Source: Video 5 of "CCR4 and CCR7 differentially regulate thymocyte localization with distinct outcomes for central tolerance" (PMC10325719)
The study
The authors ask what the chemokine receptors CCR4 and CCR7 each contribute to where developing T cells (thymocytes) go in the mouse thymus after positive selection, and to central tolerance. They place sorted, dye-labelled thymocytes on live thymic slices and film them by two-photon microscopy.

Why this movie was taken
It compares two genotypes in the same slice at one early post-positive selection stage, CD4+CD8+ (DP) CD3lo CD69+. Wild-type cells are red (CMTPX dye) and Ccr4−/− cells blue (Indo-1 AM dye). The slice, from a pCX-EGFP mouse, expresses EGFP throughout (green); cortex and medulla are told apart by stromal morphology and EGFP intensity, and are outlined and labelled. Both panels show the same field as a maximum projection through 40 µm: left without tracks, right with cell tracks coloured by elapsed time. Images were taken every 15 s for 15 min, 1–4 h after cells entered the slice. A scale bar is drawn; its length is not given in the caption.

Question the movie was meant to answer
How do wild-type and Ccr4−/− cells of this stage move, and how are they distributed between cortex and medulla?

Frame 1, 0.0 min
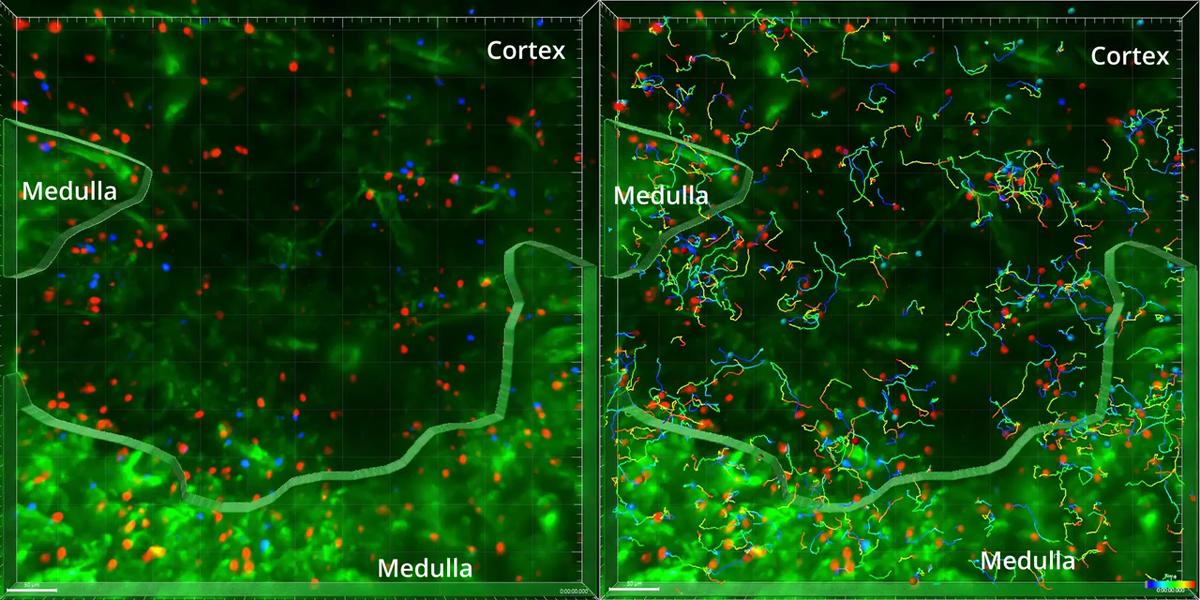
Thymocytes that have just passed positive selection are wandering through living thymic stroma, and the question is whether CCR4 already helps them reach the medulla. In the thymus generally, these cells are selected on cortical epithelium, then move to the medulla, where dendritic cells and medullary epithelial cells present self-antigens and autoreactive cells are deleted or diverted. From other work, CCR4 appears on CD69+ DP cells before high CCR7, and its ligands CCL17 and CCL22 come from medullary dendritic cells and mature medullary epithelium (PMC4105241, PMC4528182). Whether CCR4 matters for localization was disputed: one study found it dispensable in the adult thymus (PMC4105241).

At the start, both genotypes have already spread through the slice. CMTPX-labelled wild-type cells lie in the cortex, along the corticomedullary border and within the EGFP-bright medulla. Indo-1-labelled Ccr4−/− cells are fewer, with groups in the cortex, some beside the small medullary lobe, and some inside the medulla, so CCR4 is not absolutely required to occupy it. That is not proof of entry from the cortex, because the cells were laid over the whole slice and some may have settled straight into medulla. Their lower number alone says little without the input ratio. The tracks, already drawn for the whole recording, are mostly short and winding, suggesting local search rather than a directed march into the medulla.

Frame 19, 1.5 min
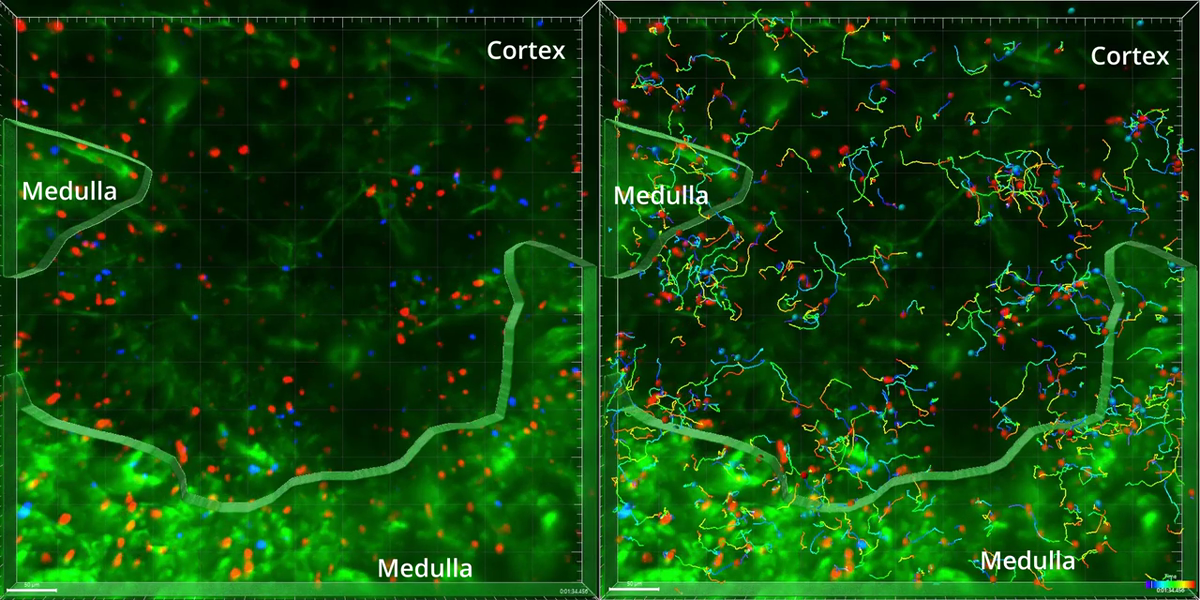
Thymocytes of both genotypes keep crawling, each on its own path, and the first clear border crossing is a wild-type cell leaving the medulla. At the upper edge of the small lobe it slips beneath the drawn border from about 0.8 min and emerges in the cortex by 1.6 min, so in projection the border can be crossed outward as well as inward at this stage.

In 90 seconds a typical cortical cell shifts about 7 µm, roughly one cell diameter, and the fastest tenth about 16 µm, while the EGFP stroma holds still, so this is active migration rather than slice drift. Ccr4−/− cells below the small lobe rearrange among wild-type neighbours, so this motility does not require CCR4.

Other cells barely move, including several wild-type cells inside the medulla. They may be held by adhesion or by TCR contact with antigen-presenting cells, but the dyes show neither, and some could be unhealthy. Near the large medullary border, a wild-type and a Ccr4−/− cell overlap for about a minute, then separate. In a 40 µm projection, they may simply have passed at different depths.

The overall distribution is essentially unchanged. At this pace, any CCR4-dependent bias would have to build up over many turns, so 90 seconds cannot reveal or exclude it.

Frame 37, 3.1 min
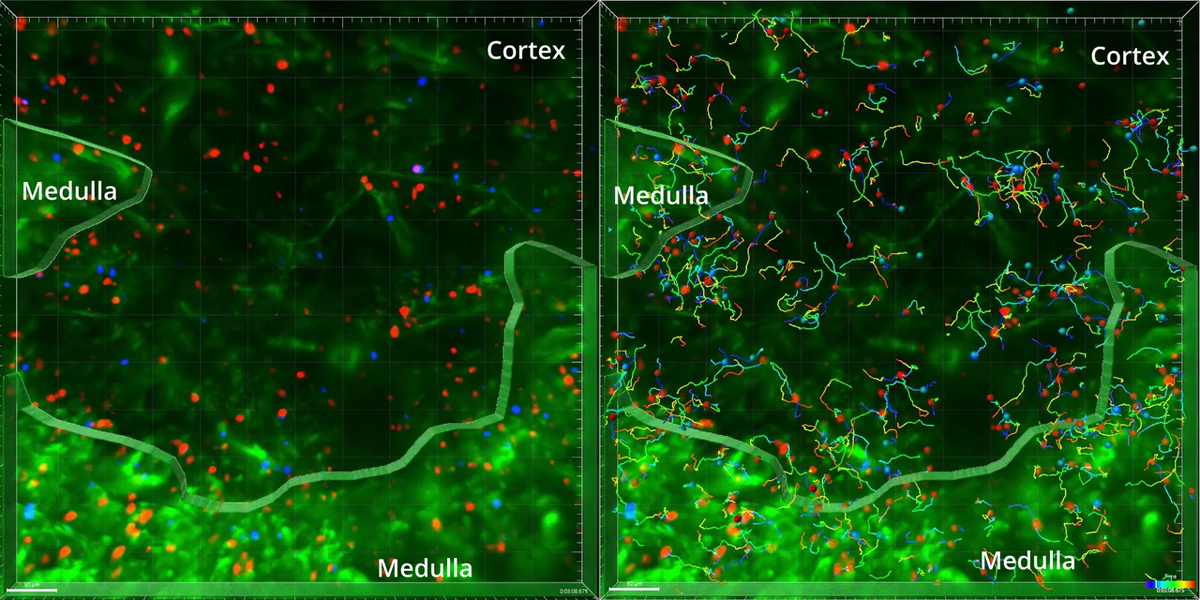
Thymocytes keep exploring locally, and a cell's genotype still does not predict whether it roams or stays put. Below the small medullary lobe, wild-type and Ccr4−/− cells reshuffle around one another yet mostly remain in the same neighbourhood, so their displacement gives little net progress. Several cells of both genotypes, in the cortex and near the large medullary border, barely advance. At that border a second wild-type cell has come up against a stationary one, and the merged, elongated signal becomes more compact by 2.4–2.9 min; by 3.1 min separate wild-type signals lie beside it. The changing outline is therefore best read as neighbours crowding one spot, not one cell changing shape. A small Indo-1 signal stays against them for most of this time, so a Ccr4−/− cell probably shares the stop.

In the cortex, CMTPX and Indo-1 signals coincide at one nearly fixed spot through most of the interval, longer than the brief overlap noted earlier. This could be two thymocytes paused together, cells stacked in depth, or a phagocyte holding both dyes. The wild-type cell that left the small lobe has slowed beside another wild-type cell just outside it, so leaving the medulla need not lead straight to long-range migration. Ccr4−/− cells also linger beside the large border, but none can be clearly followed across it, and the overall distribution is essentially unchanged.

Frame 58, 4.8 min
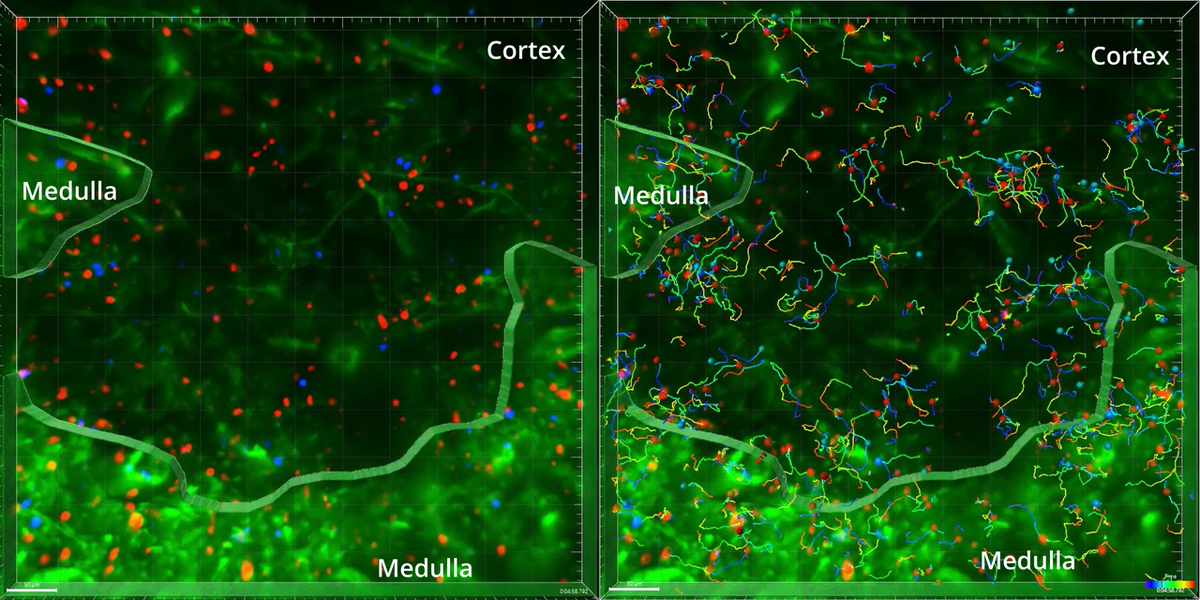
Thymocytes continue to alternate between crawling and pausing, and two neighbours of different genotype have now parted. The cortical site where CMTPX and Indo-1 coincided stays put until about 3.6 min, then resolves into separate wild-type and Ccr4−/− cells. That makes the phagocyte idea less likely: probably two thymocytes paused together or were stacked in depth. A new coincidence of the dyes forms at the edge of the large medulla by 4.6 min, so encounters of this kind, or chance overlaps, are recurrent.

Below the small medullary lobe, a few Ccr4−/− cells remain close together without entering it, while another in the cortex beside the large medulla creeps slowly and fairly steadily. Wild-type cells at the large border also shift locally, some separating from one another, without a collective crossing. Both genotypes therefore include lingering and moving cells. Local adhesion, antigen contact or stromal obstacles could set these pauses; the distribution still shows no visible CCR4-dependent change.

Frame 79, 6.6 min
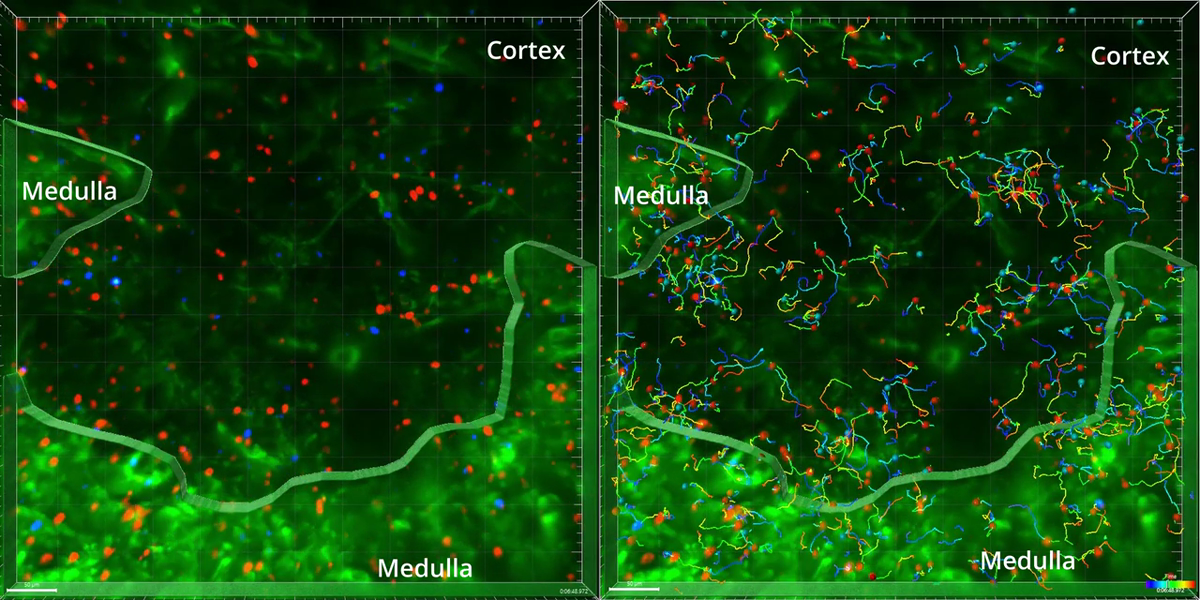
A Ccr4−/− thymocyte now crosses the drawn border of the large medulla, and it goes outward. On the medullary side of the right part of that border it is met by a wild-type cell between 4.6 and 5.4 min; it then slides beneath the outline and shows at the cortical edge by 6.4 min, about 16 µm away. In projection this is the best-followed mutant crossing so far, so moving across this boundary does not require CCR4. A single cell cannot show whether lack of CCR4 favoured leaving.

Elsewhere local search and long stops continue. By 5.1 min a wild-type and a Ccr4−/− cell lie next to each other in the open cortex between the two medullary areas, and they hold nearly the same position past 6 min before dimming, perhaps as they move in depth. They may share a stromal foothold or antigen-presenting cell, though chance stacking remains possible.

Below the small medullary lobe, the tight Ccr4−/− group loosens and one cell moves away from the lobe. Its signal flares at about 6.2–6.6 min; Indo-1 reports calcium, but without a ratio this could equally be a change of depth. Inside the medulla, cells of both genotypes remain nearly anchored, and one large wild-type signal becomes irregular, from shape change or overlapping neighbours. No entry balances the exit, so any CCR4 effect on accumulation remains unresolved.

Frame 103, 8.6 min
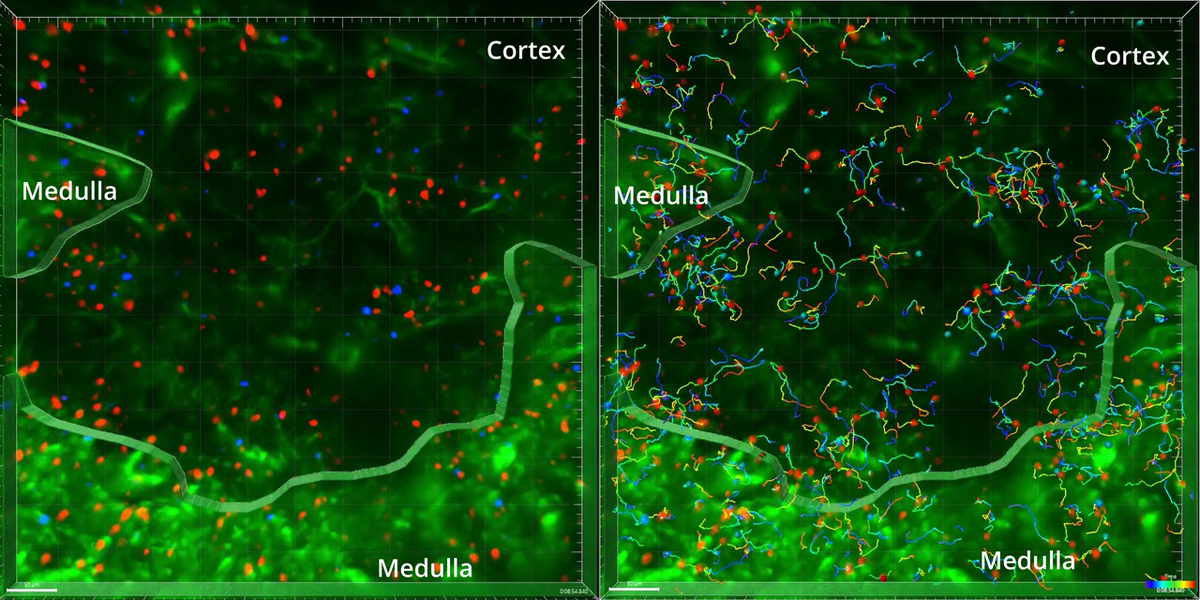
Wild-type cells are leaving shared stopping places, while several Ccr4−/− cells hold theirs, so confinement in this system is temporary and not set by genotype alone. In the upper cortex, wild-type cells press into a tight chain for most of the interval, then loosen by the end without leaving the area. Inside the large medulla, the irregular wild-type signal also resolves into smaller separate cells, which favours overlapping neighbours over one cell changing shape. They may have shared a niche or an antigen-presenting cell and released it, though chance crowding fits too.

The medullary borders are active in both genotypes. A wild-type cell in the right-hand part of the large medulla crawls up to the drawn border and slips beneath it at about 8.2 min, heading outward. Nearby, a wild-type signal fades just outside the border and one appears just inside at 6.9 min; the jump is too fast to be sure it is one cell, so this is only a possible entry. At the upper edge of the small lobe, an Indo-1 signal inside has faded, and from 7.4 min a Ccr4−/− cell appears just outside and heads into the cortex, perhaps the same cell.

Below that lobe, Ccr4−/− cells keep nearly the same spacing for much of the interval beside equally settled wild-type cells. Adhesion or TCR-induced stopping could hold them; neither requires CCR4.

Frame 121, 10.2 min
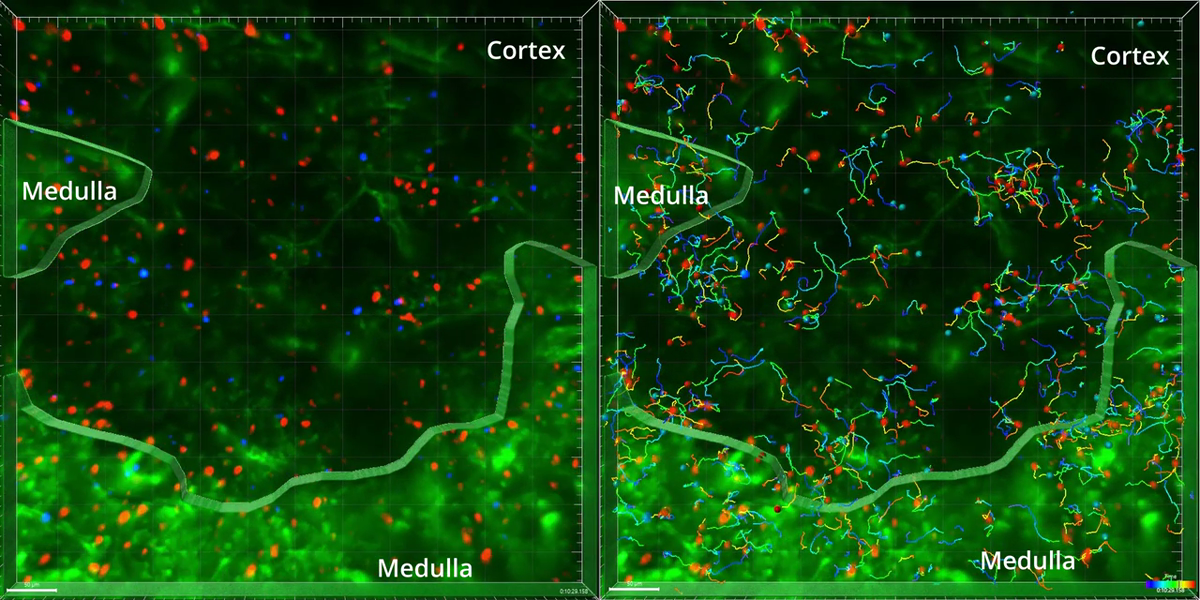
Thymocytes of both genotypes are now seen on the cortical side of borders they approached from within or appeared beside. The wild-type cell that had slipped under the large border emerges in the cortex by 9.2–9.4 min and stops just outside it. The Ccr4−/− cell that appeared beside the upper edge of the small lobe continues into the cortex, about 10 µm further by 9.9 min. Such outward moves in both genotypes suggest that medullary occupancy at this early stage is a balance of entry and exit, rather than a one-way gate.

In the upper cortex, the loosened wild-type cells edge slightly closer again, with neighbour spacing falling from about 15 to 11 µm, but they do not rejoin into a tight group. A few others gather just cortical to the left part of the large border without visibly crossing it. A dendritic cell or a favourable stretch of stroma may keep them nearby, although a crowded region would look similar.

Ccr4−/− cells also pause and meet wild-type cells. In the central cortex, CMTPX and Indo-1 overlap at one spot from about 9.2 min for most of a minute; contact or depth stacking could explain this. Below the small lobe, one bright Ccr4−/− cell moves nearly 20 µm out into the cortex while its neighbours stay close by, and another inside the large medulla remains anchored. Holding position there therefore does not require CCR4.

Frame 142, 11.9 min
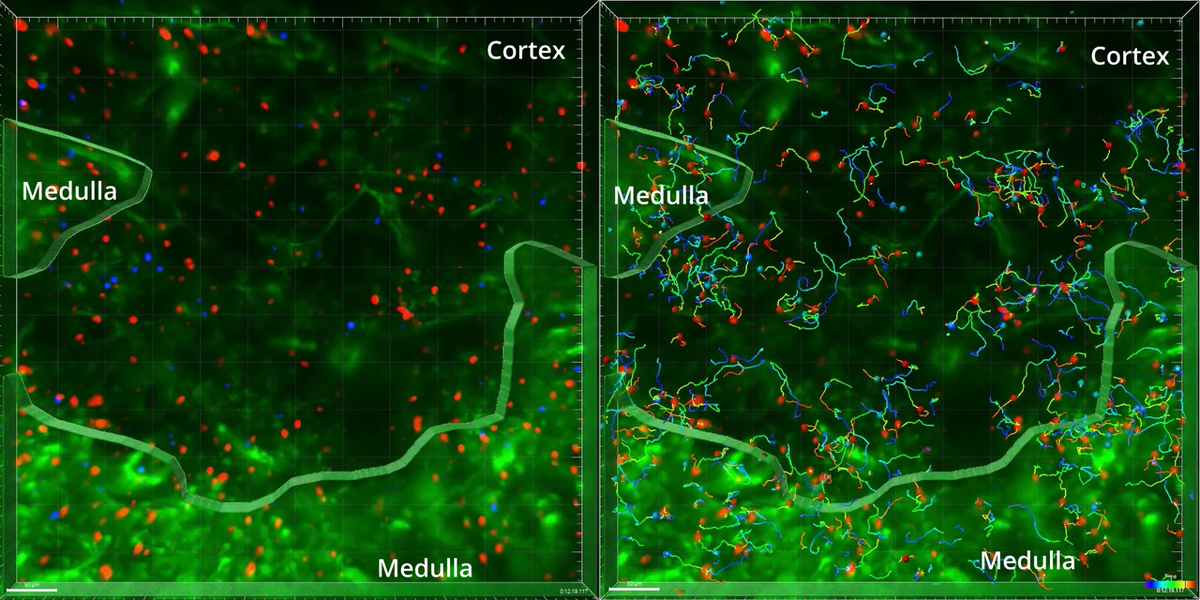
Ccr4−/− thymocytes now do what wild-type cells did earlier: several gather locally without CCR4. Below the small medullary lobe, their loose group draws into a closer string from about 11.4 min, as some cells converge while the bright one shifts about 15 µm, now back toward the lobe's level. None of these enters it. The mutants may share favourable stroma or an attractant that does not act through CCR4, but chance traffic could produce so small a group.

Wild-type cells in the upper cortex stay loosely grouped, close to where they were, while others stay gathered just outside the left part of the large border. There, CMTPX and Indo-1 signals repeatedly meet at one nearly fixed spot and are brightest together near the end, suggesting a lingering contact or stacked cells. The wild-type cell that left the large medulla is also still parked just outside its border.

Inside the large medulla, two Ccr4−/− cells hold roughly in place, one in an EGFP-bright pocket; the other lengthens by 11.9 min, perhaps repolarizing to move. The cortex–medulla distribution is still essentially unchanged.

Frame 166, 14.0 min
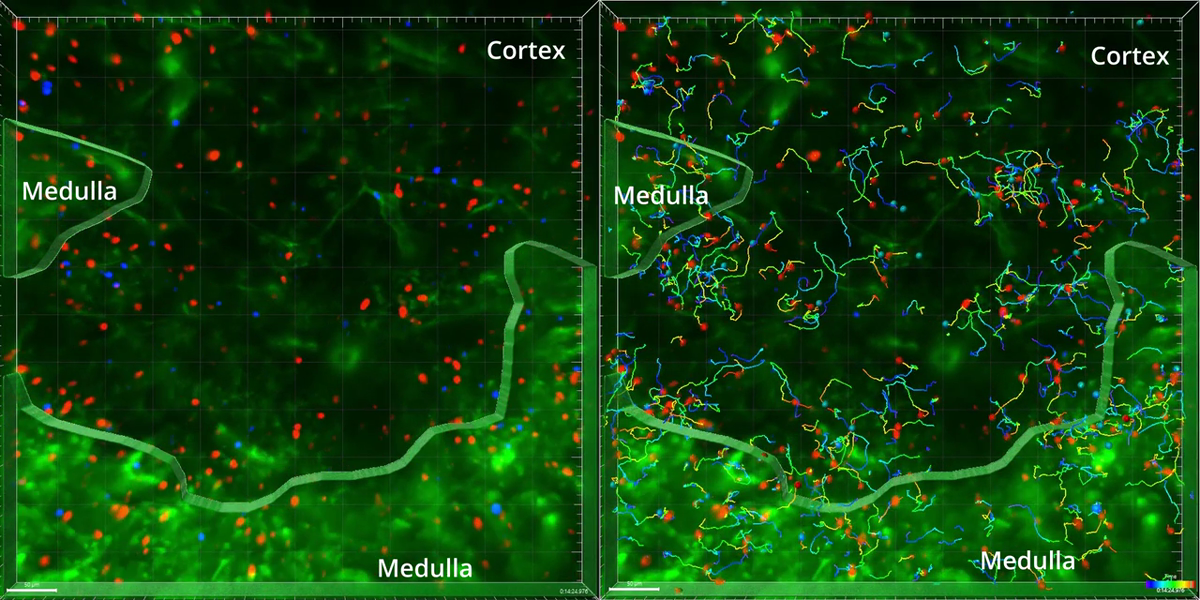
Ccr4−/− thymocytes are still both crawling and holding station. Just cortical to the left part of the large border, one creeps a short way to the medullary edge and stops there without visibly crossing, so reaching that edge does not require CCR4. It has drifted away from the fixed spot where both dyes met, which favours a crawling cell over a fixed joint contact. Its wild-type neighbours scatter, and some are beside it again at the end. Inside the small lobe, another mutant starts creeping toward the upper border from about 13 min.

In the cortex below the small lobe, a wild-type and a Ccr4−/− cell coincide for roughly half a minute, then separate. The Ccr4−/− group nearby shifts but stays compact and outside the lobe.

Inside the large medulla, the Ccr4−/− cell in the EGFP-bright pocket remains anchored. The lengthened one becomes compact again and stays bright beside a wild-type neighbour, moving only a few micrometres, so its elongation was probably not the start of sustained migration. Contact with the same antigen-presenting cell could hold both, but the dyes do not show one. Neither genotype shows net medullary entry.

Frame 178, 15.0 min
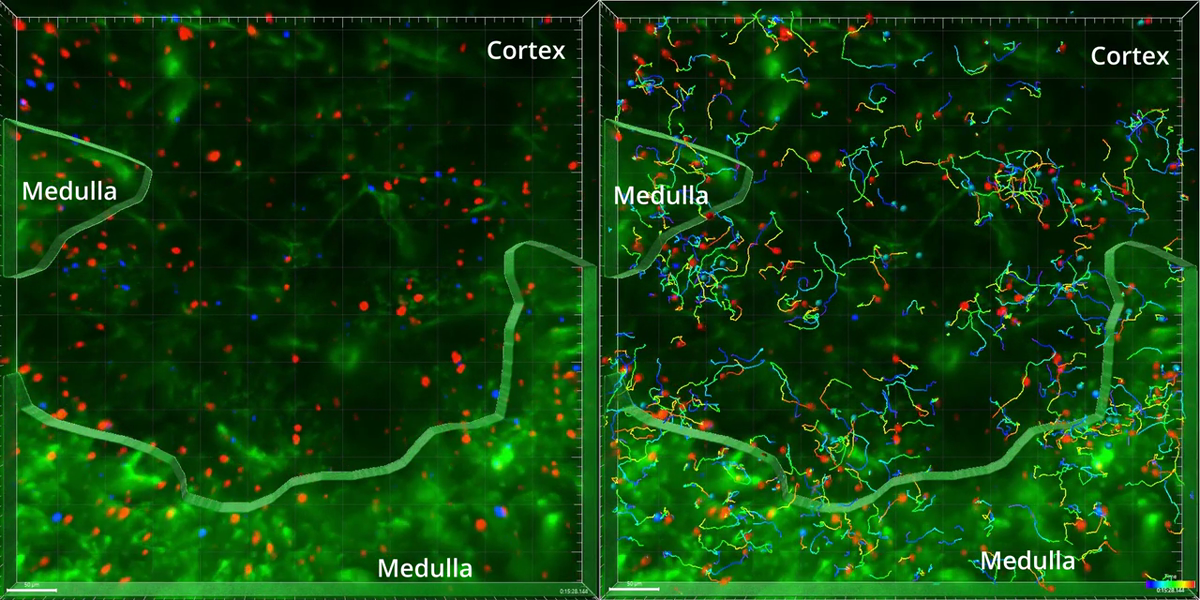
Thymocytes end the recording as they began it, alternating between short crawls and stops, and border exchange continues. Inside the small lobe, the mutant that was creeping toward the upper border reaches it and by 15.0 min straddles the drawn line, again moving outward. In the cortex above that lobe, two other Ccr4−/− cells that were pressed together move apart, so the mutants form and leave close groupings among themselves. Below the lobe, a wild-type and a Ccr4−/− signal coincide for most of the minute and then resolve side by side, another brief contact or crossing in depth, while the mutant group stays outside.

The Ccr4−/− cell at the left part of the large border still sits beside wild-type cells without crossing, and the one in the EGFP-bright pocket remains nearly anchored. At the right part of that border, a mutant holds just on the cortical side, where one had come out of the medulla earlier; it is probably the same cell.

Fifteen minutes therefore show that these cells can move, pause, occupy the medulla and leave it without CCR4. They do not exclude a modest CCR4-dependent bias in entry or retention. From other work, such a bias could build over hours, so it needs cell densities normalized to input and many tracks.

